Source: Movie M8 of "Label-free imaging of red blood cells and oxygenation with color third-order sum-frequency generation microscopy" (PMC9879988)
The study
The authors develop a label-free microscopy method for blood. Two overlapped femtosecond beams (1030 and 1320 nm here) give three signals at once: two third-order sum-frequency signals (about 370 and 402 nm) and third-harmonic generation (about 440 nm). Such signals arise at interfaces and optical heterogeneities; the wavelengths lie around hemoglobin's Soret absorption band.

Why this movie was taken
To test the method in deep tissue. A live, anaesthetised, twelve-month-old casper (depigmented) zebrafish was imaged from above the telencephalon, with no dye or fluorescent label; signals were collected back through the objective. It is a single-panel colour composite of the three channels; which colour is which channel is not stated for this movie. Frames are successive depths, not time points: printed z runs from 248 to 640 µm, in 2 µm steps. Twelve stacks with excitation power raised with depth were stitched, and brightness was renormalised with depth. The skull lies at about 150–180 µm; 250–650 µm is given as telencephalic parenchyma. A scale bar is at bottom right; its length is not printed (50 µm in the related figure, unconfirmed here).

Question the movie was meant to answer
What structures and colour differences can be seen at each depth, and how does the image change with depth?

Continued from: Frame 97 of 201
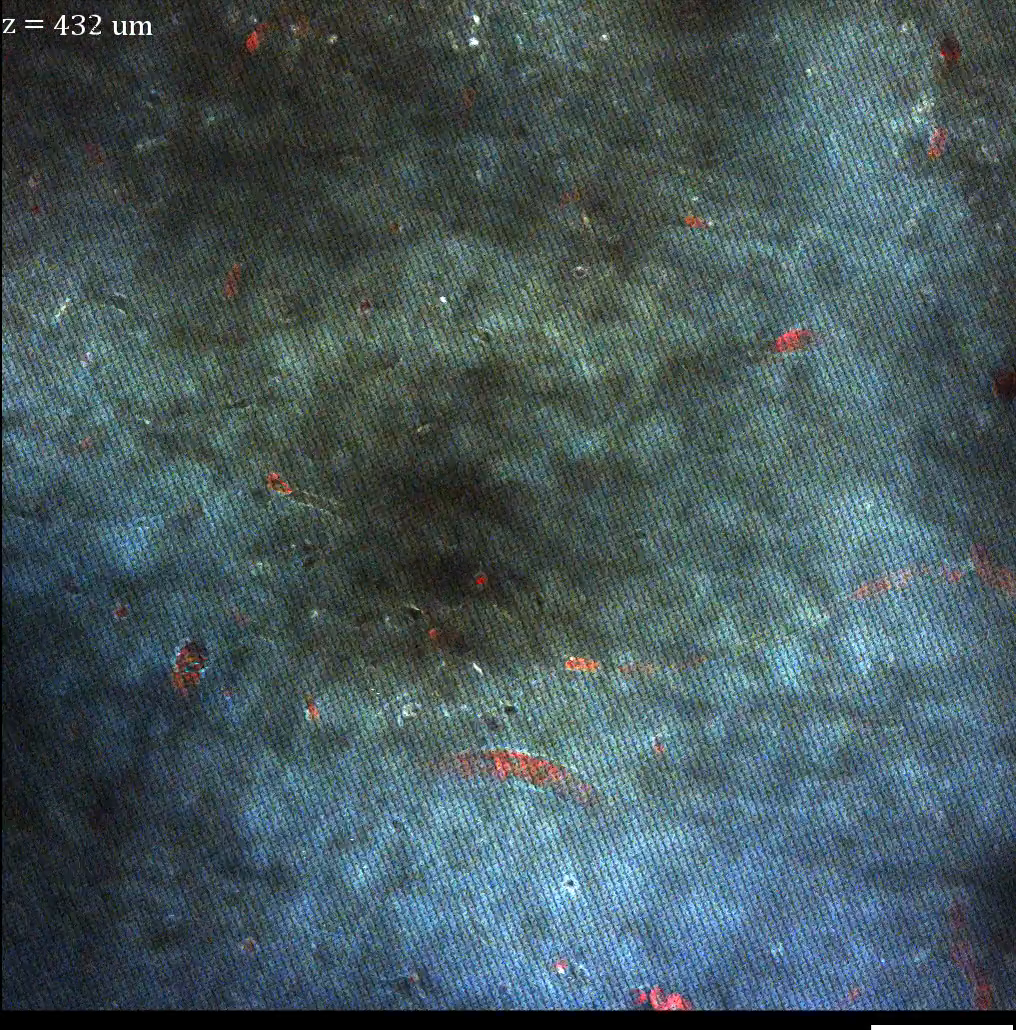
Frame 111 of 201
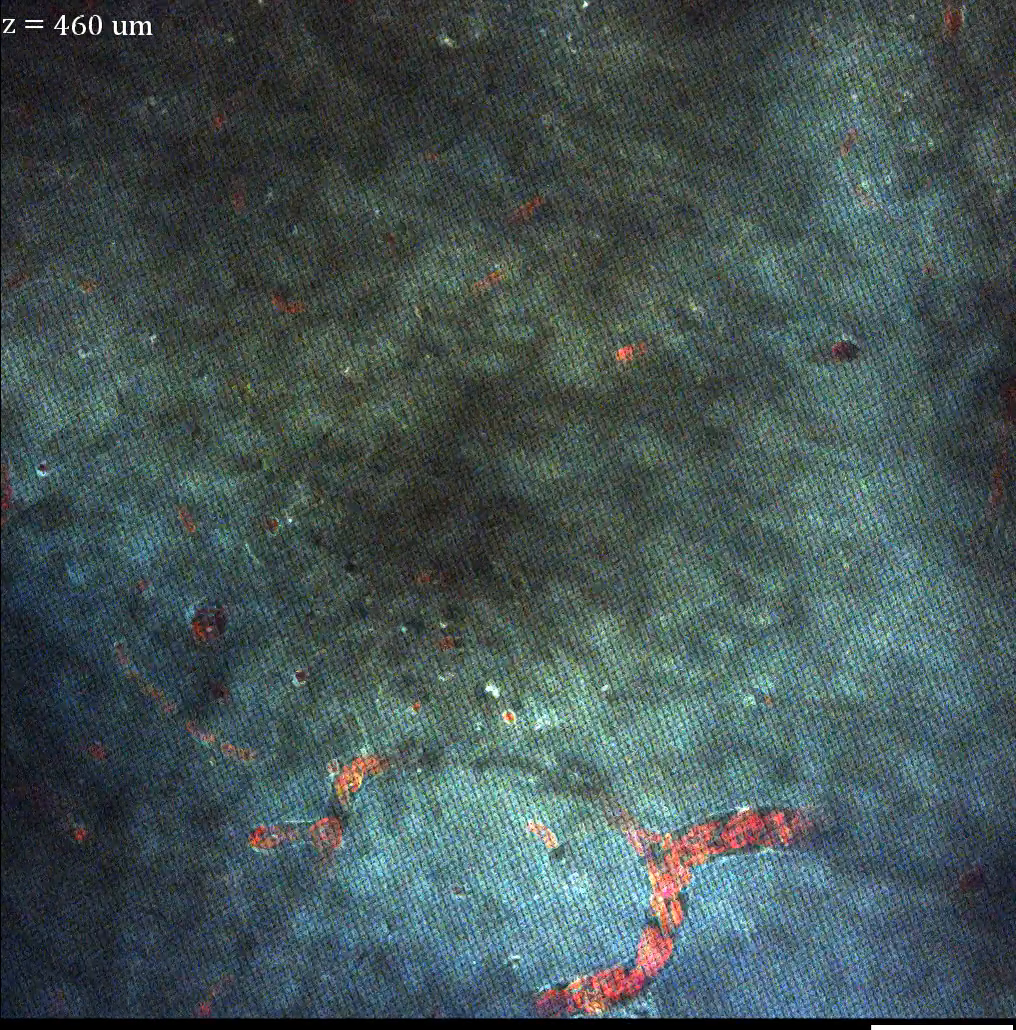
The arched vessel proves to be a branch of a larger vascular junction, so this is where a wider vessel connects with the finer supply of the deep telencephalon. Its crest passes through focus by 436–442 µm, confirming the earlier grazing reading; its two limbs then separate as the plane descends. One limb meets a wider vessel that enters focus at about 444 µm, forming a clear Y by 450 µm, while the other bends down into smaller vessels. By about 454 µm the trunk of the Y also joins a second wide vessel at the margin, which had come down steeply from 432 µm packed with rounded bodies. A fine side branch leaves the arch near 446–450 µm. Flow direction, and so artery or vein, remains undecided.

At 442 µm individual red cells lie closely packed between pale-edged walls, with dark gaps that are probably plasma. The wider vessel fits several cells across, unlike the single-file capillaries.

By 452–460 µm a dark arc lies exactly beneath the vanished crest, the clearest shadow by overlying blood so far. The older central patch grows more diffuse, as a shadow from far above would, though scattering or stack renormalisation could contribute.

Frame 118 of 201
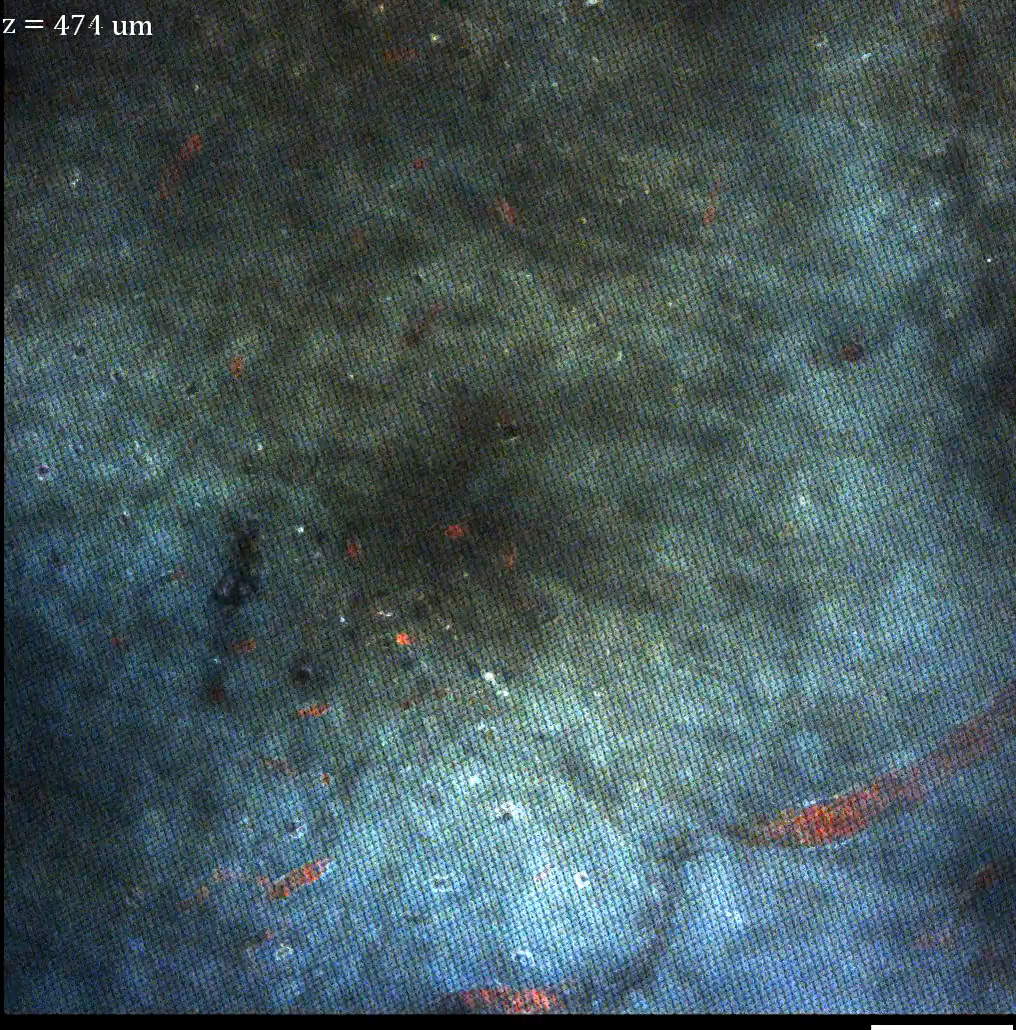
The wide vascular junction now lies above the focal plane, and its two broad limbs carry on deeper, so it forms a second, larger crest below the arch. The trunk still joins the limbs at 464 µm, dims by 468–472 µm, and at 474 µm leaves a dark band along its former course: another shadow cast by overlying blood. One limb extends toward the far flank; the other is a short segment near the margin. On the opposite side, the arch's narrower limb splits into fine branches at 468–472 µm, probably where it meets the capillary bed.

Beside the bright granules, blood signal comes and goes between slices, as intermittent red cells would produce. Several pale rings with dark centres nearby could be capillaries lacking red cells in these slices. The steep near-side vessel, traceable without a break from the near-flank fork at 390–394 µm, is blood-like through 472 µm and gives way at 474 µm to a dark, elongated profile, perhaps plasma or shadow. The simultaneous brightness and border shift suggests a new stack, so this timing is not purely anatomical.

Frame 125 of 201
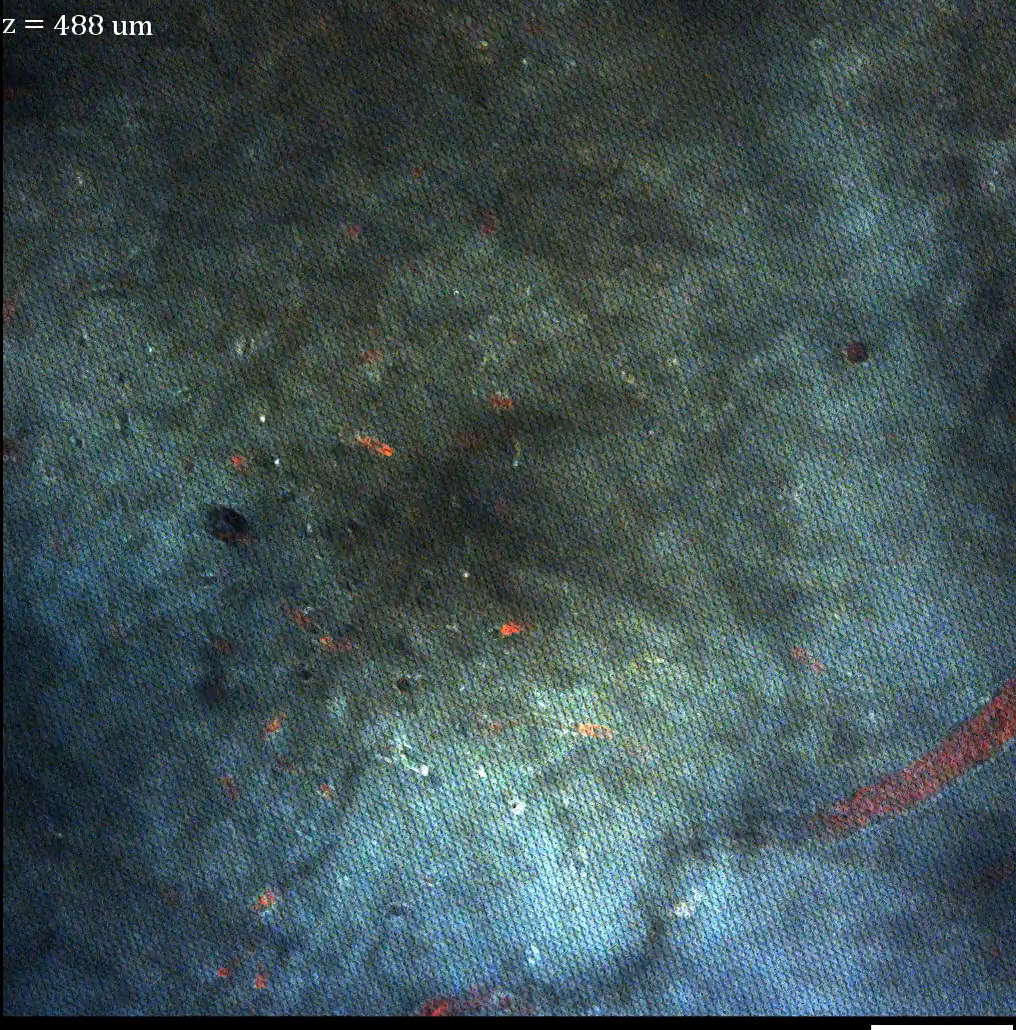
The two broad limbs from the vascular junction diverge and descend into deeper telencephalon. The far-flank limb stays densely filled with blood signal while its inner end recedes outward between 474 and 488 µm. A dark trail follows its former course back toward the junction, so this shadow too lengthens behind a sloping vessel. The opposite limb slips toward the margin. Near the arch's finer branches, an elongated vessel shrinks to a compact profile by 484 µm, probably turning downward.

The near-side dark profile, at first elongated with pale-rimmed bodies inside, contracts to a sharp-edged oval by 484 µm and briefly shows blood signal at its edge. That favours a vessel lumen with few red cells in focus over a shadow. Single-file capillaries still show short plugs, one hollow at 486 µm and solid at 488 µm, possibly a nucleated red cell cut at different levels or successive cells passing.

Two pale rings fade within about 10 µm, so they are not long upright capillaries; rounded cells or short vessel bends are possible.

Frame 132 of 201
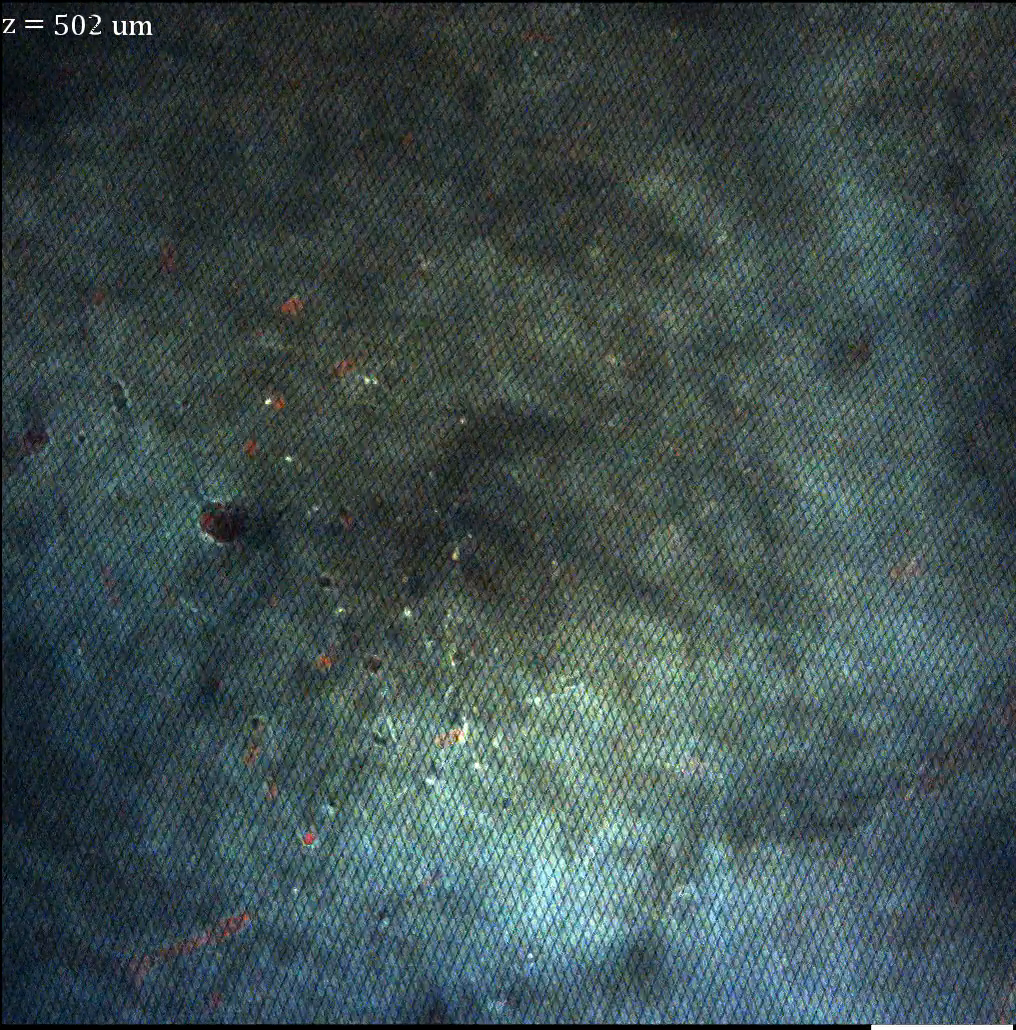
The telencephalon's deep vessels are passing their blood between wide limbs and fine capillaries here, and one capillary forms a small arch near the bright granules. At 488 µm it is a faint line with a blood-like plug toward its outer end. By 496–500 µm the plugs have drawn apart, one inward and one outward, as expected if the plane passes below the crest and cuts two descending limbs. Moving red cells could also contribute.

The near-side oval holds its position over 14 µm, and by 502 µm blood-like signal fills much of its pale-edged interior, confirming an upright vessel whose lumen was mostly free of visible red cells above. The far-flank limb dims and leaves a diffuse dark band, so the plane is leaving it, and the opposite limb is gone from the margin, with only a dark spot there. A new vessel appears near the near-side margin at 498–502 µm, running nearly horizontally.

A branched pale strand at 498–500 µm could be capillary wall, myelinated fibre or glial process. Granules persist to 502 µm.

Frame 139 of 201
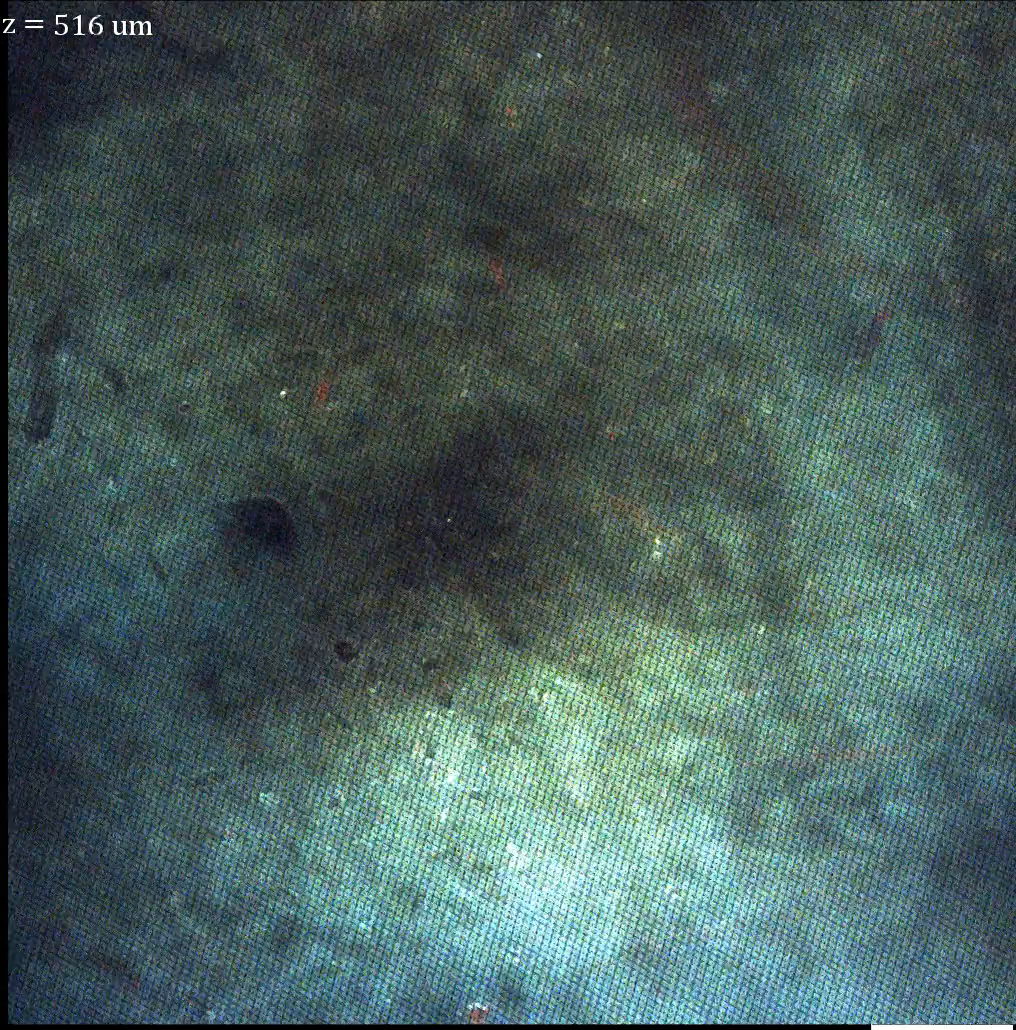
The deep telencephalic circulation branches here. The vessel at the near-side margin gains a side branch by 504–508 µm and forms a clear forked junction by 512–514 µm, while the upright near-side vessel widens into a two-lobed, blood-filled profile, perhaps where a tributary joins. Toward the far flank, a nearly horizontal capillary shows a compact plug from 504 µm, a longer stretch at 512 µm and only faint signal at 514 µm, as expected of intermittent red cells or a gently tilted course.

The branched pale strand persists to 514 µm with a blood-like plug beside it through 508 µm, so part of it is probably capillary wall; finer branches could still be myelinated or glial.

At 516 µm the upright vessel turns dark, most blood signal fades and the central shadow broadens. Brightness and border shift together, so a new stack probably contributes; blood loss cannot be inferred.

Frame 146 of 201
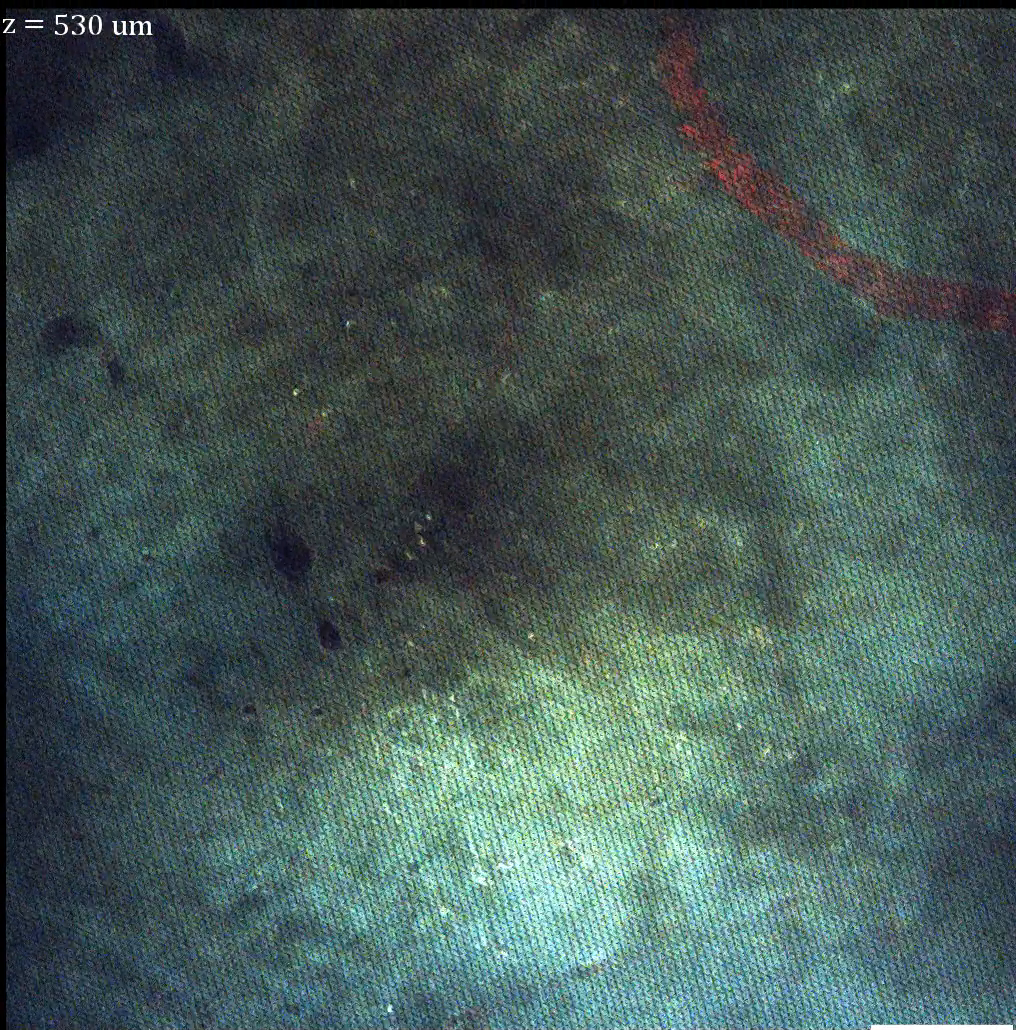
A broad vessel carries densely packed blood through the deep telencephalon here. Toward the far flank, it is a faint band at 516 µm, traceable to the margin by 520 µm and strongly blood-like by 526–530 µm. It holds nearly the same curve as it sharpens, so the vessel runs almost horizontally. Its short streaks are probably many red cells packed across the lumen, perhaps smeared by flow. A thin pale stub at its bend around 524–526 µm may be a small branch; artery or vein remains undecided.

On the near side, the upright vessel stays dark while drifting toward a smaller dark oval, as if the two may join deeper. The elongated margin vessel shrinks to a compact dark profile. These shifting, sharp-edged profiles look like lumens. Blood stacked above an upright vessel could shadow it from within, sparing the horizontal one. Yet this vessel still showed blood signal at 514 µm beneath the same column, so weaker detection in the new stack or cell-poor plasma is also possible. A row of unidentified granules appears in the central patch by 526–530 µm.

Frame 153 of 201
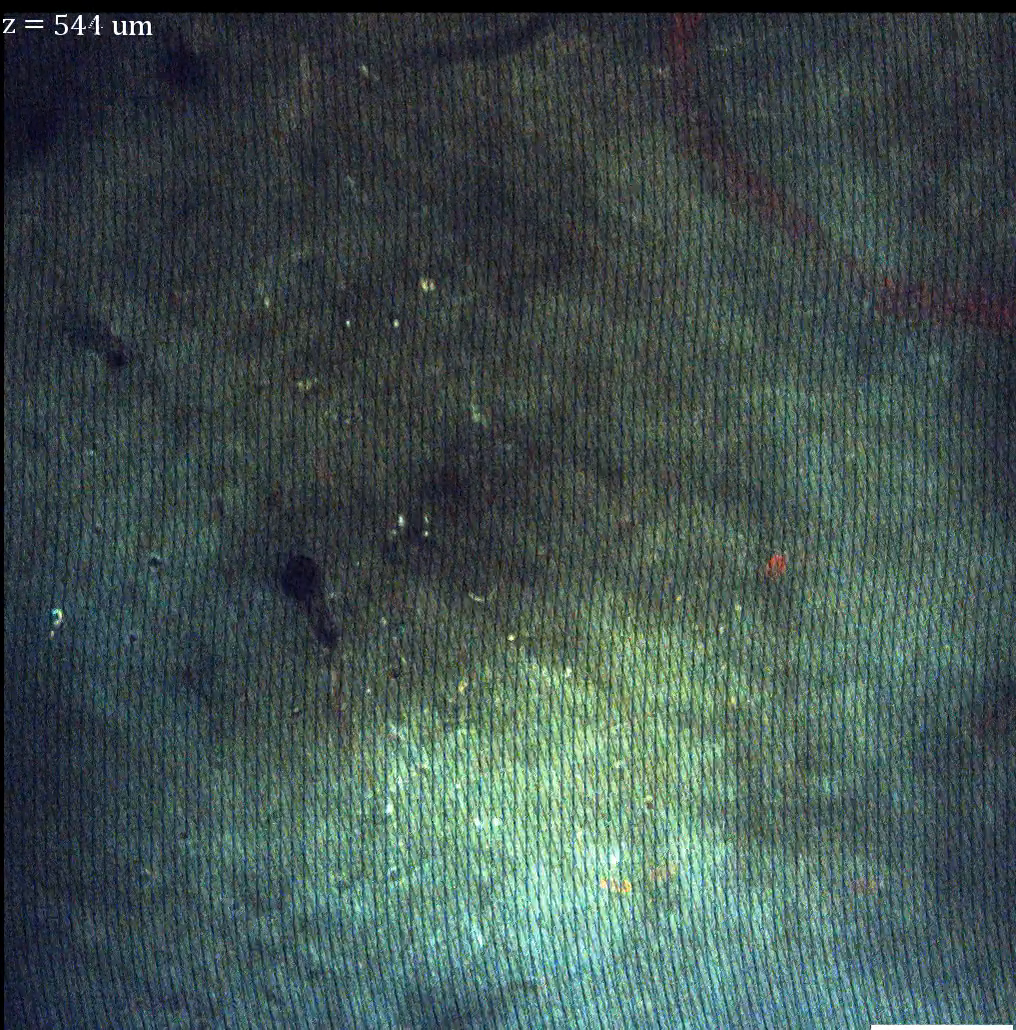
The dark lumens of the deep telencephalon connect here, supporting the guess that they are vessels. The near-side upright vessel and its smaller neighbour draw together with depth, and by 540–544 µm form one profile, a round body with a tail. A faint blood-like strand continues from the tail at 542–544 µm, so this is probably a vessel with a side branch, though part of the tail could be shadow left by a sloping tributary. Two dark ovals near the opposite margin merge in the same way. From about 538 µm a thin dark band also curves along the far margin, either another vessel running nearly horizontally or the shadow of one.

The broad far-flank vessel stays blood-filled to about 536 µm, then fades along its curve, its middle sooner than its outer end. The plane is leaving its underside, and the outer end probably dips slightly deeper.

New compact blood-like bodies appear at 542–544 µm, one toward the far flank and others in the bright tissue, probably red cells in capillaries. The central granules now form two short, facing rows, perhaps walls of a small lumen.

